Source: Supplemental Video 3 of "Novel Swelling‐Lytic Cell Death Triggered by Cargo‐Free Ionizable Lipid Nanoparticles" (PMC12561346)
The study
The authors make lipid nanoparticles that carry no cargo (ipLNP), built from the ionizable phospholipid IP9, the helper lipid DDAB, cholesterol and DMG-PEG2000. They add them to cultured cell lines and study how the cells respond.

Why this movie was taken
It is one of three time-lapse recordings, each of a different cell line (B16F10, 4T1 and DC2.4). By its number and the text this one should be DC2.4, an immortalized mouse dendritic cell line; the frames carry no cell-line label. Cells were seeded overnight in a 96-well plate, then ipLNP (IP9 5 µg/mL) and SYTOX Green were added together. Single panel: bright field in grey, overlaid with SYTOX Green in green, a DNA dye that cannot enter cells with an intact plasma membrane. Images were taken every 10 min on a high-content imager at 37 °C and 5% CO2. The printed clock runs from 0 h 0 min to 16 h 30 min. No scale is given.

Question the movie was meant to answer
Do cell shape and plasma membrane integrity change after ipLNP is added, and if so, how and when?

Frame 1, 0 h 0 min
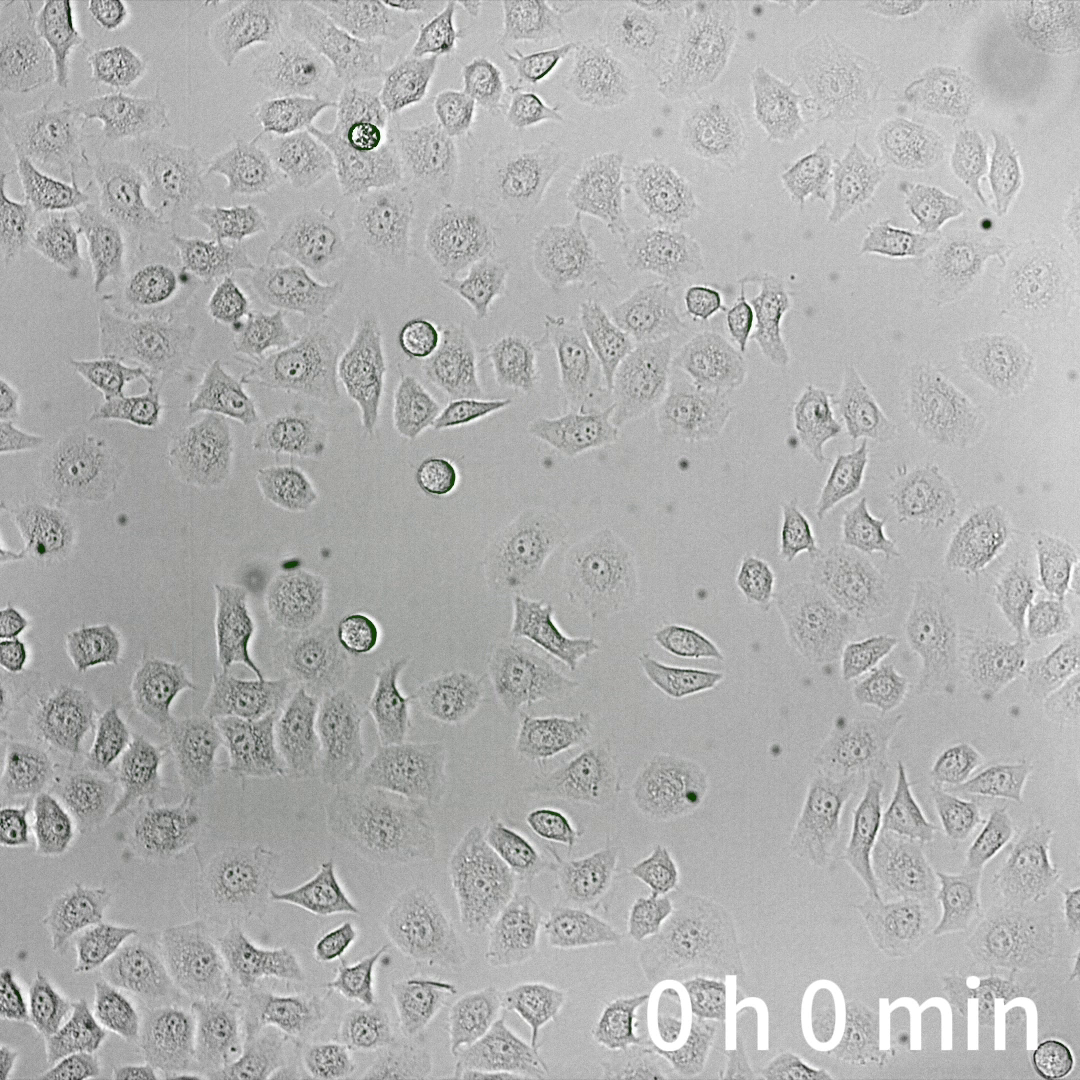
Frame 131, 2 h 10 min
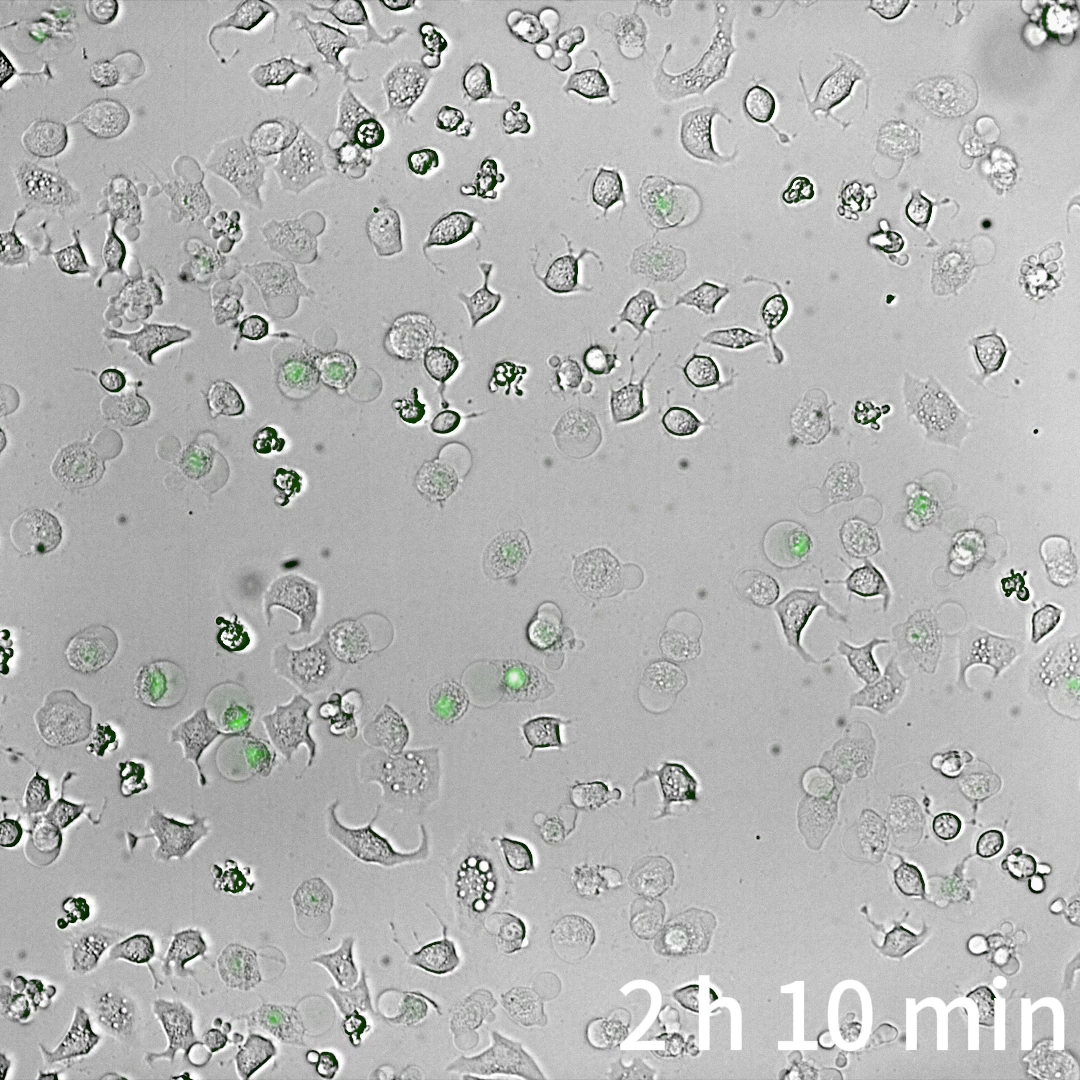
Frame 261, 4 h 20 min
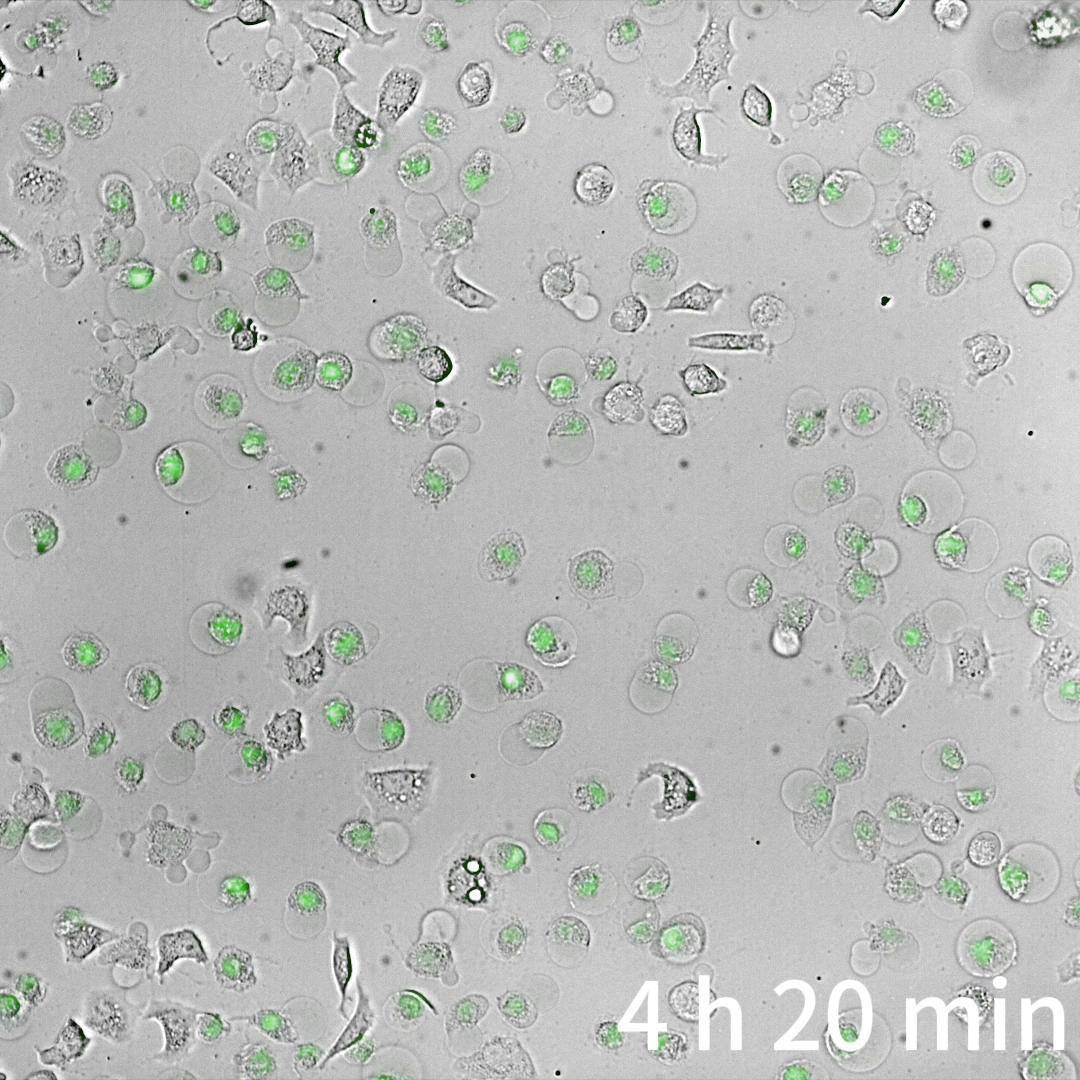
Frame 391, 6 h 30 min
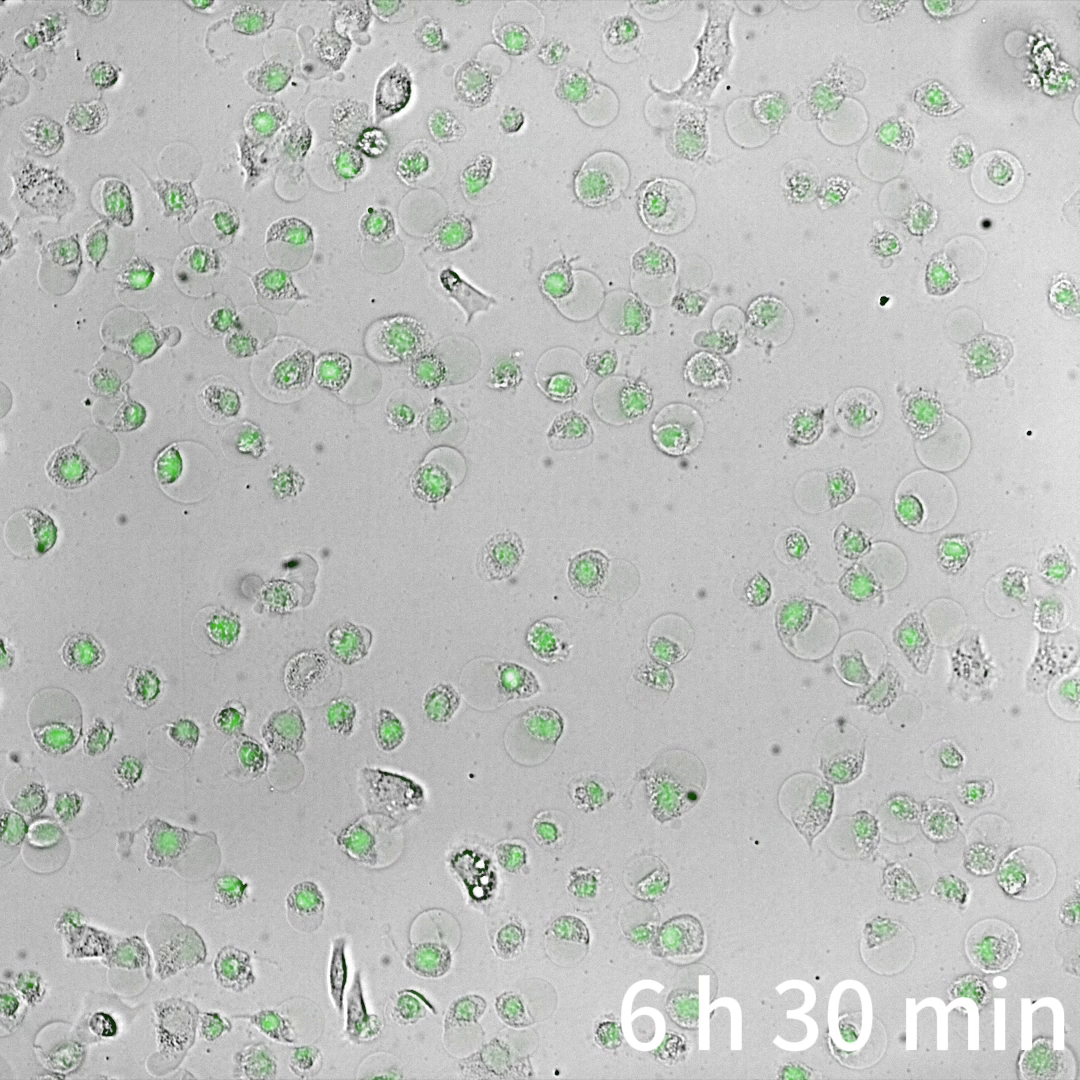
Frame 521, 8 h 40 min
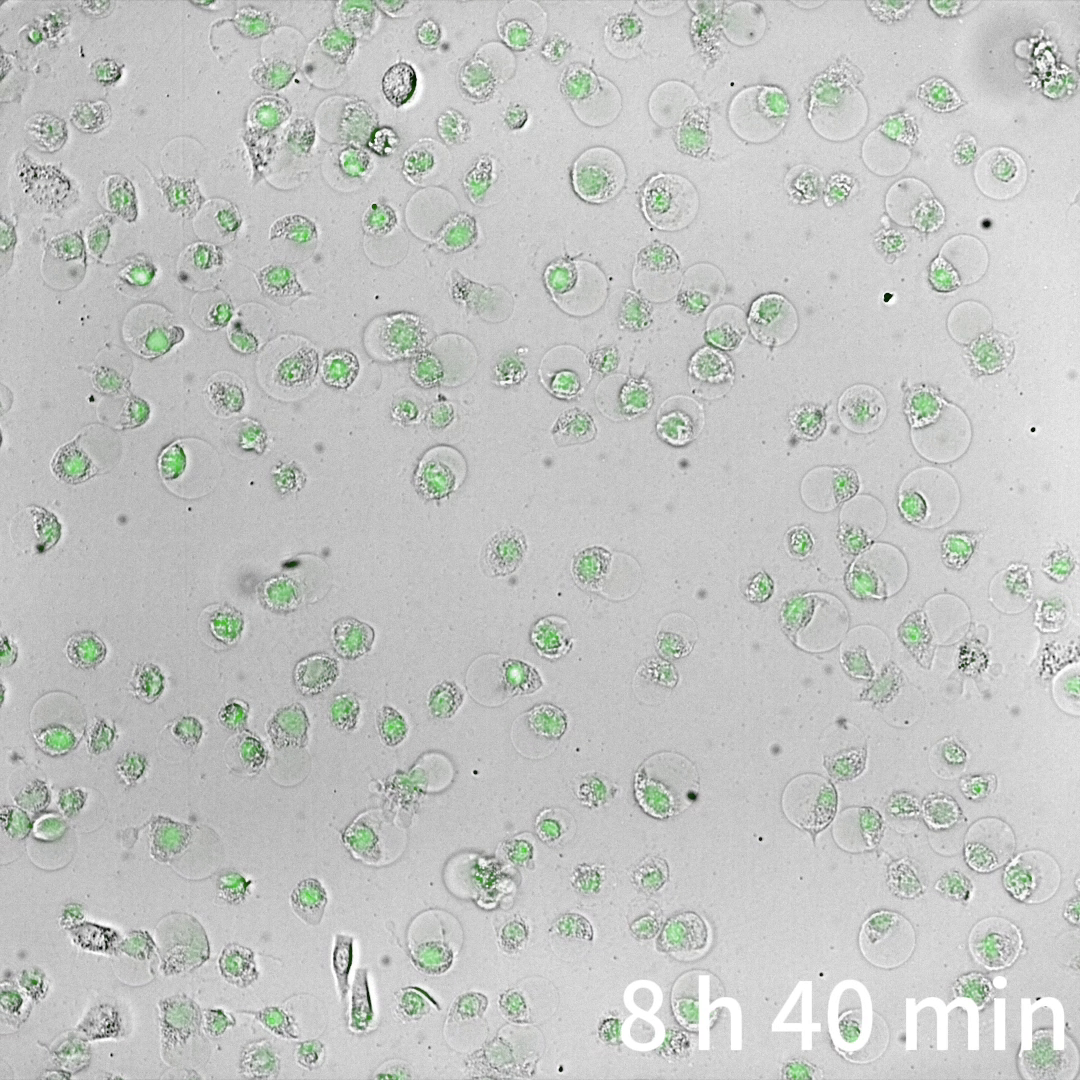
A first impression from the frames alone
Cells swell and lift membrane balloons before SYTOX can be detected in their nuclei. The frames show many pale, ballooned bodies whose nuclei are unstained or faint, and the same bodies stain in later frames. The inference is an early conductance that passes ions and water and lifts membrane off the cortex, followed by a larger leak that admits dye. Swelling before dye entry is known from macrophage pyroptosis, so the order alone does not separate gasdermin pores from lipid-induced defects. The length of the lag differs between cells and could report pore size or number. Slow dye binding or a detection threshold could also produce a lag.

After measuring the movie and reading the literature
Dying cells balloon shortly before dye becomes visible
In 22 of 22 scored dendritic-type cells dosed with empty lipid nanoparticles, swelling or blebs were seen before a clear DNA-dye signal in the nucleus, but much of the wait comes from slow dye filling and from a movie overlay that hides weak green, so a separate dye-tight swelling stage is not shown.

The movie cannot settle the proposed mechanism. It has no separate dye channel, one image per 10 min and no untreated control, and my attempt to measure cell area failed in 7 of 9 cells. What follows is about visible order only. 

The order is real. Of 27 randomly drawn stained cells, 22 could be scored, and in 22 of 22 the bleb or swelling came before a clear nuclear SYTOX signal. The visible wait was usually 30 to 40 min. With looser thresholds a minority lose the lag: 1 of 17 at an excess of 4, and 7 of 17 under a noisy rule that picks up edge green. 

Much of the wait is display. The overlay hides weak green on mid-grey and shows it on dark pixels, so debris and cell edges look green while the background does not. Under the better-fitting blends a nucleus is near half its final display level when first visible. Using only dark pixels in pale, rounding cells, dye was above baseline in 0 of 7 at the bleb image, 4 of 10 ten minutes later and 7 of 10 after twenty. The detectable gap is one or two images. 

Dye then rises gradually in 20 of 22 cells, more slowly in pale cells (about 95 min) than in shrunken ones (about 30 min). A small leak that fills slowly would do this without a dye-tight stage. Extrapolating back, dye entry begins after the bleb under one display model and before it under another. Cell 74 is the exception: it paled for four images and then lit up in one step. One cell in 22 cannot carry a two-stage rule. 

The lag is not general to the particle. In 4T1, 8 of 9 cells, and in B16F10, 6 of 9, already show faint green in the first balloon image, though their darker background makes weak green easier to see. 

The source paper states that dye stays out during shrinkage and rounding. Its Figure 4e shows DC2.4 blebs at 100 and 120 min and green at 130 min, without giving a lag. It proposes pores of 3.6 to 5.4 nm from CT26 data, which by inference would admit SYTOX. Swelling before dye is known in pyroptosis, the nearest case being PMC6294780, and in ferroptosis. This is a coarse new example of a known sequence; ion flow, pore size and the roles of gasdermin, NINJ1 or lipid damage remain untested.

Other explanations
1) Dye entry starts with swelling and the whole lag is display, binding and sampling. For: nonlinear overlay, 46% of plateau at first sight, power-blend onset near zero, first-image dye in 14 of 18 4T1/B16F10 cells. Against: 0 of 7 at the bleb image (small n), cell 74. Not excluded; about 40% and overlapping with the main explanation. 
2) Two-stage damage, with ions first and a dye-passing lesion later. For: cell 74 pales and enlarges from 1 h 30 min with near-zero excess for four images, then jumps to 39; precedents in checks. Against: 1 of 22 cells, its area mask touched a neighbour's balloon, 20 of 22 graded, no ion, dextran or knock-out data. GSDME cleavage was shown in CT26 and HeLa, not DC2.4; DC2.4 showed 80% lipid peroxidation. About 15% as a general rule. 
3) Contractile blebbing before any leak: likely for the dark shrunken clusters (8 of 22 scored), so blebs alone do not prove osmotic entry; it does not explain paling. 
4) Slow chromatin opening or weak dye binding: cannot be tested here. 
5) Green rims on dark cells: overlay artefact, 5 of 27 strips rejected for it.

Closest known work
Nearest: PMC6294780 (opened, passages): pyroptotic macrophages swell ~13 min before SYTOX Green and take up calcium 6-15 min before PI; necroptotic balloons coincide with integrity loss. Same order; other trigger, finer sampling, ion data. 
PMC10987646 (opened, passages): ferroptosis; ion flux, swelling and ballooning first, then NINJ1-dependent small-dye uptake. Same sequence with genetics. 
PMC8167089 (opened, passages): ferroptosis; calcium, rounding and a swelling bleb before PI; nanopores, PEG protection. 
PMC8720079 (opened, passages): GSDME, gradual pore formation and a sublytic phase, by flow cytometry. 
PMC12561346 (source, opened). 
Left as new: only a per-cell timing for this particle in DC2.4, at coarse resolution, and a possible link between route and filling rate. One search on LNP swelling found no other such timing.

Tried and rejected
Green threshold alone for onset: fooled by dark-edged cells. Additive and max overlay models fit badly; screen overpredicts green on grey background. Exact dye onset by inverting the blend: depends on the model. Baseline +1 on all pixels: 7 of 17 at or before the bleb, mostly dark cells, judged unreliable but reported. Projected-area segmentation: unusable in 7 of 9.

